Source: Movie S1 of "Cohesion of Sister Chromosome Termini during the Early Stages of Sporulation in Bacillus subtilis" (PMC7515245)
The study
The authors follow the terminus region of the chromosome in live sporulating bacteria, wild type and mutants. A sporulating cell divides asymmetrically, near one pole, into a small prespore and a large mother cell, and chromosomal DNA is pumped across the septum into the prespore.

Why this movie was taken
It is the basic wild-type description, showing one representative cell of strain CRW447 (tetOR-mCh WALP23-gfp); parts of neighbouring cells may be in view. Red: TetR-mCherry bound to a tetO array at 171°, marking the terminus. Green: WALP23-GFP in the membrane, showing cell outline and septa. Single overlay panel; live cells in a microfluidic chamber at 32°C, imaged every 3 min. Times are hours after resuspension in sporulation medium. The caption says T3-T8, but 70 frames at 3 min is about 3.5 h, so the end time is unsure. Scale bar stated as 1 µm; no clock is visible in the two frames checked.

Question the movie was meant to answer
Where is the terminus label within the cell, and how do its number of foci and position change over time relative to the membrane and any septum?

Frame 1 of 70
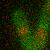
The starved Bacillus subtilis cell being followed is about to split its two chromosome copies between unequal daughters. In other work, sporulating cells stretch these copies into an axial filament, with origins held at the poles and termini near the middle. The polar septum then closes over one chromosome, trapping roughly its origin-proximal third, and the DNA pump SpoIIIE drives the rest into the prespore. The terminus should therefore cross last, while the other chromosome's terminus stays in the mother cell. TetR-mCherry bound at 171° marks this region, and WALP23-GFP marks the membrane, so the movie can show when sister termini separate and where each sits relative to the septum.

For now, the cell appears not to have divided asymmetrically: WALP23-GFP runs weakly along its length with no distinct band across either end, although a young septum could be lost in this coarse, noisy image. Its terminus label forms one broad patch near mid-cell, as expected before translocation. That patch could be a single terminus or two sisters lying too close to resolve; the bright specks within it are too near the noise to count as foci. A neighbouring cell also carries terminus label, in a more spread-out region.

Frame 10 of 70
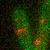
The followed cell still holds its terminus region near mid-cell about 27 minutes later, and no WALP23-GFP band shows that a polar septum has closed. Its TetR-mCherry patch compacts, elongates and broadens from one time point to the next without lasting separation. This fits local chromosome motion within a confined region, with focus and compression probably adding to the shape changes. One terminus or two unresolved sisters remain possible.

The neighbouring region is two cells joined end to end, because a bright WALP23-GFP band crosses it between the two terminus signals throughout this interval. It is probably a division septum left from growth, since it separates two long cells rather than cutting off a small pole. In the lower cell, diffuse terminus label gathers early into a compact focus, which moves away from that septum over roughly the first 20 minutes. In the upper cell, a weaker focus comes into view and shifts toward the septum. These are termini of different cells, so their distance apart says nothing about sister separation or transfer into a prespore.

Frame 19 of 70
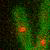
The followed cell still keeps its terminus region near mid-cell after another 27 minutes, so there is no sign that the terminus has begun moving toward a prespore. Its TetR-mCherry label first stretches, obliquely and then along the cell's long axis, sometimes with two hints of brightness, and later gathers into one compact focus. Two closely held sister termini shifting relative to each other could do this, but so could one flexible locus moving within the nucleoid, and the lobes never separate for long. WALP23-GFP shows no lasting polar band; faint transverse streaks come and go like compression ripples.

In the two neighbouring cells the termini stay on their own sides of the septum between them. The lower cell's focus holds its place with small sideways shifts, while the upper cell's weaker focus flickers and is faintest at the end, probably by moving through the focal plane. Neither cell shows a polar septum of its own in the part that is in view.

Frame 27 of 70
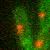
The followed cell begins to build its polar septum at the end of these 24 minutes: WALP23-GFP rises near the lower end from a barely brighter zone to a patch spanning the cell, about half again as bright as the lateral membrane. This starts roughly 75 minutes after the first frame. The patch is still broad, so a closed septum is not resolved.

The terminus region has not yet moved toward that pole. Its TetR-mCherry label splits at one time point into two foci lying side by side across the cell, then rejoins, stretches obliquely and compacts again. Two resolved foci make paired sister termini more plausible than a single mobile locus, though one noisy sample cannot prove it.

In the neighbouring cells, the upper cell's focus returns within minutes and is now bright, which favours movement through the focal plane over bleaching as the cause of its earlier fading. The lower cell's focus shifts farther from the septum between the two cells early on, then holds.

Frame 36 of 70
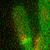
The followed cell has laid down a polar septum and its terminus has now reached it. WALP23-GFP forms a slightly oblique band across the cell near the lower end from the start of these 27 minutes and stays at the same place, so the patch seen before was the septum forming.

The terminus first separates briefly into two lobes along the cell axis near mid-cell, and after rejoining it shows a weaker lobe on the septal side. Over about the last 12 minutes the label moves roughly one cell width toward the septum, stretching and again showing two lobes about half a cell width apart. It now forms one dimmer focus at the septum, and a faint haze of TetR-mCherry is beginning to spread through the mother cell. This fits SpoIIIE reeling in the last of the prespore chromosome: in other work the pump moves its share in about 20 minutes [PMC4744071], and the septal membrane here began to brighten nearly half an hour ago. The pump also strips proteins from DNA as it passes [PMC4744071], so a terminus that crosses should lose its TetR-mCherry rather than carry a focus into the prespore.

In the neighbouring cells, the upper focus fades and flickers, while the lower stays near its end, dimmer.

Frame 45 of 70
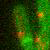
The followed cell most likely completes transfer of one terminus into the prespore early in this interval. Within minutes its compact TetR-mCherry focus disappears for about three time points, and label spreads evenly through the mother cell up to the septum. That haze is about twice its earlier level, while the cell's total label hardly changes, so the protein has been released from DNA rather than lost. Defocus is unlikely, because the septal band stays distinct throughout and the neighbouring upper cell's focus is sharp as the haze first fills the cell. SpoIIIE stripping TetR from the terminus as it pumps the DNA across would do this, about 30 minutes after the septal membrane first brightened. A companion movie of a spoIIIE36 pump mutant shows bound foci and no such rise in haze.

About 12 minutes in, one focus re-forms on the mother-cell side, close to the septum, and remains there, though faint at some times. It is dimmer than the mid-cell label was, as expected if only the mother cell's own terminus is left, although why that copy also vanished for several minutes is unclear. The faint label in the far half of the cell is freed TetR-mCherry rather than a second terminus.

In the neighbouring cells, the upper focus flickers and then brightens, while the lower label widens and splits.

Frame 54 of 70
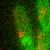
The followed cell has begun to engulf its prespore, while the mother cell's terminus stays close by. The WALP23-GFP band thickens and curves: it bulges toward the mother cell and, at several time points, its edges extend along the sides toward the pole, making a cup. In other work the septum curves first, and the mother-cell membrane then takes about an hour to migrate around the prespore [PMC5158138]. The lateral membrane brightens much less than the cup, so added layers of membrane are a better explanation than rising reporter level alone.

One TetR-mCherry focus remains just on the mother-cell side of this membrane. It dims and lengthens at times, shifts slightly back toward mid-cell and condenses again, without net progress. With one copy probably already transferred and stripped of label, this is best read as the mother cell's own terminus, confined near the septum. The weak label along the rest of the mother cell stays diffuse, as free TetR-mCherry would.

In the neighbouring cells, the upper focus fades and returns as a broader patch, while the lower label repeatedly splits and merges, ending dimmer.

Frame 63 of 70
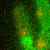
The followed cell's prespore membrane now forms a rounded, brighter block, as expected when a second membrane wraps the prespore, and the mother cell keeps its terminus just outside. WALP23-GFP at the prespore reaches about twice the lateral level and the block lengthens along the cell, while the rest of the cell brightens little. Completion of engulfment is not resolved.

The TetR-mCherry focus edges away from the block and back within minutes, stretches briefly along the cell axis, then ends dimmer and spread along the block's near face. This is local motion within a confined zone, not one-way pulling. In a companion strain that carries the TetR-mCherry gene near the origin, a prespore signal appears late while a mother-cell focus likewise stays beside the prespore. No signal appears inside this block, which is what a stripped terminus would give if no new TetR-mCherry is made there, so its absence does not argue against transfer. Label along the rest of the mother cell remains a diffuse haze.

In the neighbouring cells, the lower label brightens again near its end, alternating between one focus and a broader or paired patch, and the upper one flickers in place.

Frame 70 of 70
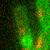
The followed cell ends the movie with a rounded prespore and one visible terminus on the mother-cell side of it. Over these last 21 minutes the TetR-mCherry label dims, stretches briefly, condenses close to the WALP23-GFP block, then weakens again slightly farther from it. These back-and-forth shifts show no net approach, so they fit local motion of the mother cell's terminus near the prespore rather than a terminus still being pumped by SpoIIIE. The label elsewhere in the mother cell stays a diffuse haze, still above its level before the terminus reached the septum, so the freed TetR-mCherry has not all found binding sites again.

The block keeps its place and rounded outline, at about twice the lateral membrane's brightness, compatible with a prespore wrapped in two membranes. Neither a separate ring nor a closing edge is resolved, so completed engulfment is an inference. No terminus appears inside it, as expected for a transferred copy without bound TetR-mCherry.

In the neighbouring cells, the upper focus fades and returns, while the lower label goes from compact to broad or paired and finally elongated. No polar septum is seen in either within view.

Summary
A sporulating *B. subtilis* cell shares two chromosomes unequally. A polar septum traps part of one and SpoIIIE pumps in the rest, so its terminus enters last while the sister terminus stays in the mother cell. The pump strips proteins from DNA and moves its share in about 20 minutes [PMC4744071].

Here, timed from the first frame, the followed cell held its terminus region near mid-cell for about 75 minutes, once splitting briefly into two foci. WALP23-GFP then built a band across one pole (75–81 minutes). From about 93 to 105 minutes the terminus label moved roughly a cell width to this septum. At 108–114 minutes the focus vanished and TetR-mCherry spread through the mother cell at about twice its earlier level, with total label almost unchanged. This is probably the prespore terminus crossing and losing its TetR-mCherry. From 117 minutes one dimmer focus, probably the mother cell's terminus, stayed near the septum to the end. The septum thickened, curved into a cup and became a rounded block about twice as bright as the lateral membrane, as in engulfment.

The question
The movie largely answers this. Before septation there is one terminus patch near mid-cell (frames 1 and 19), seen as two foci or lobes only at single time points (frames 21, 29 and 35). The septal band appears at frames 26–28. The label moves toward it in frames 32–36, has no clear focus in frames 37–39, and returns as a single focus on the mother-cell side from frame 40 to frame 70. Two lasting foci are never seen, and none lies inside the prespore. A transferred terminus would be unlabelled unless new TetR-mCherry were made there, so crossing is inferred from release of label, not watched directly. The membrane and terminus signals are slightly offset sideways, so exact contact with the septum cannot be judged.

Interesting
1. The focus dissolved into a mother-cell haze about 30 minutes after the septal membrane first brightened, then returned dimmer. Stripping by SpoIIIE explains the haze, the timing and the unchanged total; a companion spoIIIE36 mutant shows no such rise. I am fairly confident of this. Why the mother cell's own focus was also missing for three time points is unclear; it may have been dim, spread out or out of focus. Faster imaging, and TetR made inside the prespore, would test it.

2. The mother cell's terminus did not return to its original mid-cell position but stayed near the prespore for 90 minutes. It could be tethered to the septum, or left there after being drawn along with its sister. A companion wild-type-pump strain with TetR-mCherry made from near the origin shows the same placement. I am confident of the position, not the cause. Following it in mutants that block mother-cell gene expression (*spoIIGA*) would help.

3. The neighbouring region is two cells joined end to end, with a septum visible between their termini early on. Their well-separated foci are therefore not sisters. The lower cell's label sometimes splits into two, which could be its own sister termini; confidence is low. An origin marker would show chromosome number.

